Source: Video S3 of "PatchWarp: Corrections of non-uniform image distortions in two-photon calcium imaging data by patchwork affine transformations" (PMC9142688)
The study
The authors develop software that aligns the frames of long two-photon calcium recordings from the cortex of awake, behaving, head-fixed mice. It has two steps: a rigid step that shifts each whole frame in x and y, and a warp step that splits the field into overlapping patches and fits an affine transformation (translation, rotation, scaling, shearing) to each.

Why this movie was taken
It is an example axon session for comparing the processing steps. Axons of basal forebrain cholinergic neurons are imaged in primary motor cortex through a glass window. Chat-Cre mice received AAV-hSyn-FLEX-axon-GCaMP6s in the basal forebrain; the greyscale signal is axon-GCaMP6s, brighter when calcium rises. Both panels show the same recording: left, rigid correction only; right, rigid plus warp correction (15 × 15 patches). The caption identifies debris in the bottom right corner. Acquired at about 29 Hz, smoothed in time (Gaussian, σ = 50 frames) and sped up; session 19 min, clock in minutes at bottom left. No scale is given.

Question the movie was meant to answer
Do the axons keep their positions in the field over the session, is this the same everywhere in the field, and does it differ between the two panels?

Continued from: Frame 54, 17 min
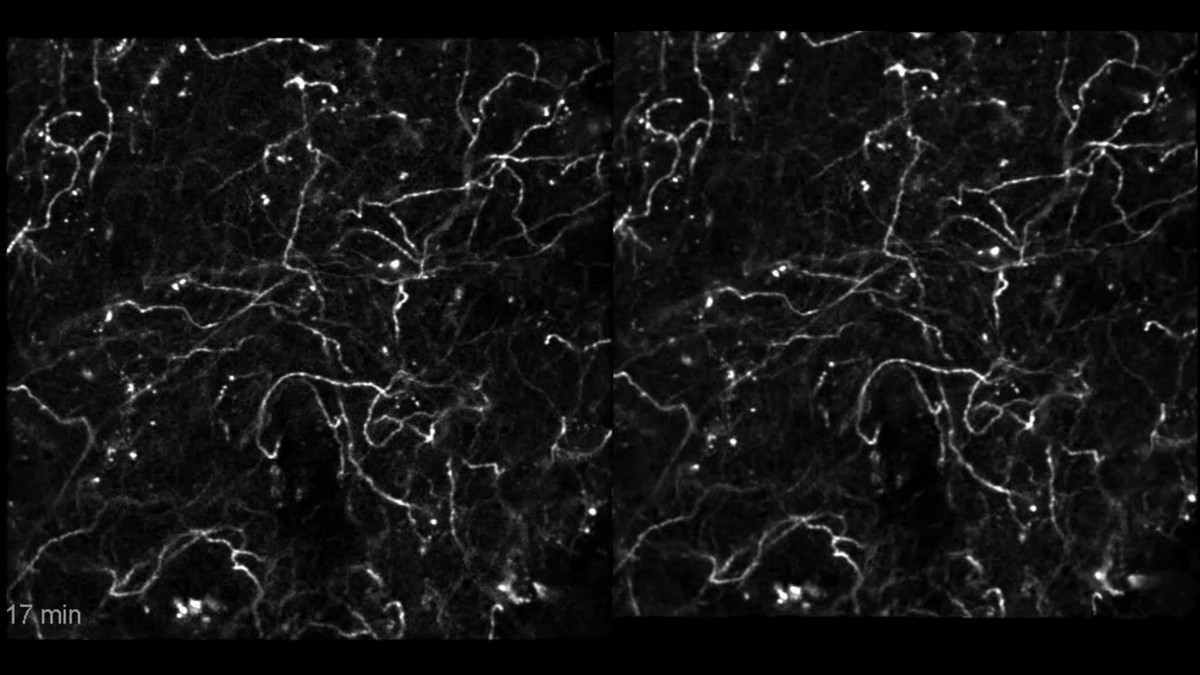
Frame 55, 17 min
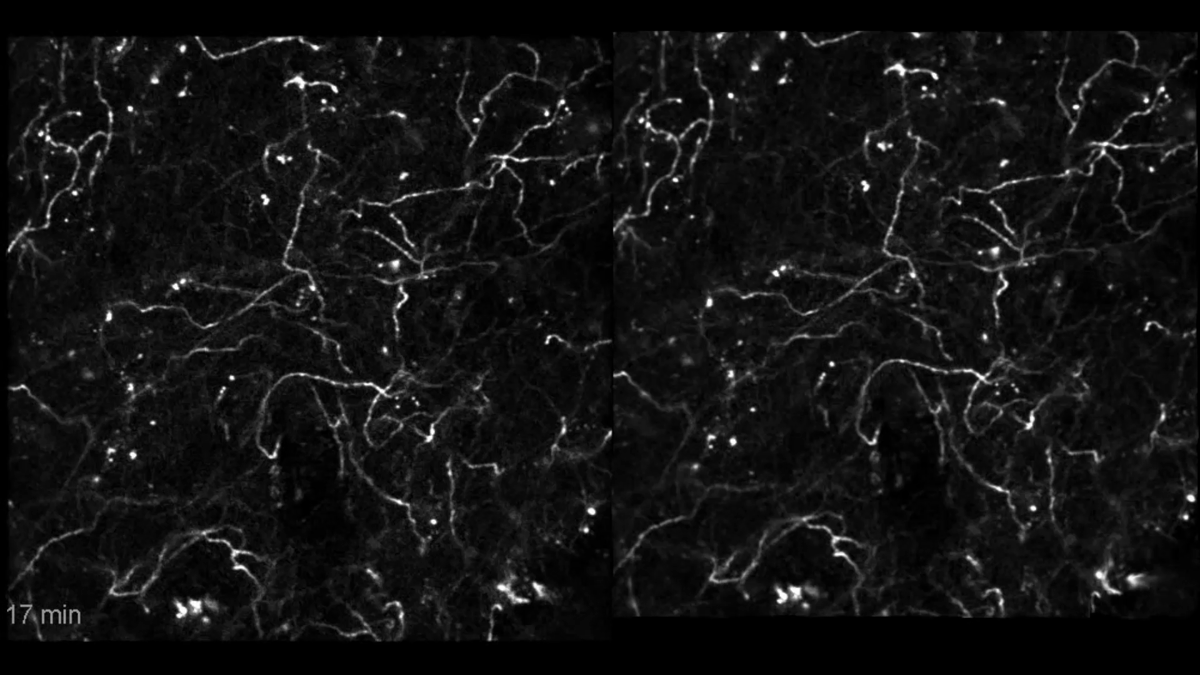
The cortex has probably moved almost all the way back in depth to the level it jumped to at 16 min, because the cholinergic arbor again closely resembles that view. The arch's outer limb weakens, and the descending axon loses brightness along its upper course and its upright side branch fades, while its downturned tip stays traceable. The loops, the kinked axon and the strand linking the loops to neighbouring branches also dim, while the fine sideways fibre above them becomes more continuous. The upright fibre beside the angular branch dims and shortens.

The debris area brightens as those axons fade, again favouring refocusing. The loops and descending axon have now risen and fallen together, so a brief calcium change remains possible.

The arch, its curled tip, the hook and the distant branch point hold their places during this step in both panels. The rigid-only border shifts slightly, consistent with corrected whole-tissue motion, and the depth change itself offers warping nothing to correct.

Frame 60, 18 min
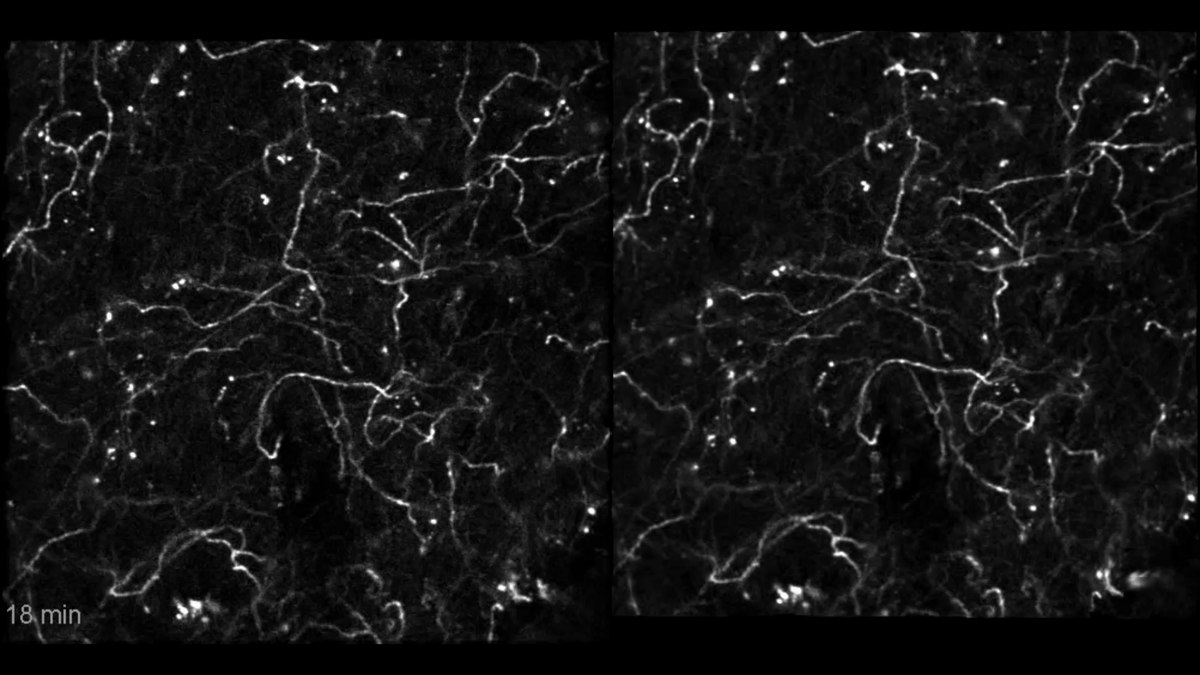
The cortex probably stays near the new depth it reached at 16 min, with small wobbles, so the cholinergic arbor keeps one overall view. The arch's inner, curling limb dominates throughout, the outer limb remains faint and the upright fibre with the sharp bend stays clear. The descending axon brightens and dims twice without returning to its level before 16 min, and the bright spot at the far end of the loops weakens slightly. By the end the debris is less bright and spread. Focus can explain these wobbles, and changes in axonal calcium could contribute.

The rigid-only border shifts again, so the whole tissue probably moved slightly sideways and was corrected. Across the session, the smaller motion that the rigid step leaves behind has added up unevenly: the sides of the field have spread about 1% apart, and the tissue around the dark zone has moved about 0.4% of the field's width toward the debris edge while the bead beside the arch has moved less. In the warped panel the same axons keep their places to within about 0.3%, almost all of it gained in the first minute. The exception is the debris corner, where the changing shape makes position hard to judge even after warping.

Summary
Basal forebrain cholinergic neurons send branching, beaded axons into motor cortex to release acetylcholine. Axon-GCaMP6s reports calcium in these axons, but only where they lie in the focal plane.

Over about 18 min the arbor kept its overall layout while different segments came into view. From 1 to 4 min it alternated between two recurring views, often within about 20 s. The arch's outer and inner limbs traded prominence, and distant fibres and debris changed in step. Further swaps and intermediate views followed, including a full flip and return around 12 min. From 13 to 16 min the arbor crept slowly, then jumped at 16 min to a view beyond any seen before, and stayed near it with small wobbles.

The likeliest cause of the swaps is cortex moving in depth. Segments reappeared along the same paths, which argues against growth or retraction, and the debris should not carry calcium signals. The whole field, including background and compact bright clumps, also lost brightness over the first two minutes, so the early dimming need not be calcium.

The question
Answered for in-plane position at the sampled times. After rigid correction alone, the axons do not keep their positions equally everywhere. The two sides of the field spread about 1% apart between the first and last frames, over half of it within the first two minutes, and the tissue around the dark zone moved about 0.4% of the field's width toward the debris edge. The bead beside the arch moved less. After warping, the sides spread about 0.3%, nearly all in the first minute, and most axons stayed within a fraction of a pixel. Typical displacement over the session was about five times smaller than with rigid correction alone (0.3 against 1.7 pixels in this video). The debris corner is the exception: its shape changed too much to judge.

These shifts are too small to notice by eye. The rigid step absorbed larger motion of the whole field, seen as a slow creep of the border and a jump around 17 min. Neither step can restore depth, so both panels show the same swaps. Samples about 20 s apart and temporal smoothing hide brief motion.

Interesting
1. The cortex seems to revisit similar depths, sometimes within 20 s, and to settle at a new one after 16 min. In other work axial shifts of several micrometres occur in behaving mice (PMC7318612). I am fairly confident of depth movement, but its cause here is a guess; posture, locomotion or licking could drive it. Repeated z-stacks, a calcium-independent marker and synchronised behaviour video would test it.

2. The tissue spreads quickly at first and then slowly. It could be relaxing or swelling under the window, or the scan width could be drifting as the microscope settles. The extra shift around the dark zone is harder to explain by the scanner, because it is local; a vessel changing size is one guess. Confidence in the shift is high, in its cause low. Imaging a fixed fluorescent grid on the same schedule would separate tissue from scanner, and intravascular dye would show whether a vessel changes.

3. Most axons dim together near 2 min without a full swap of segments. This could be a fall in cholinergic drive: in other work these axons track arousal and movement (PMC10238096). Confidence is low, because debris and background also dim, and the dips near 8 and 12 min come with swaps. A calcium-insensitive fluorophore in the same axons with pupil or running measurements would test it.

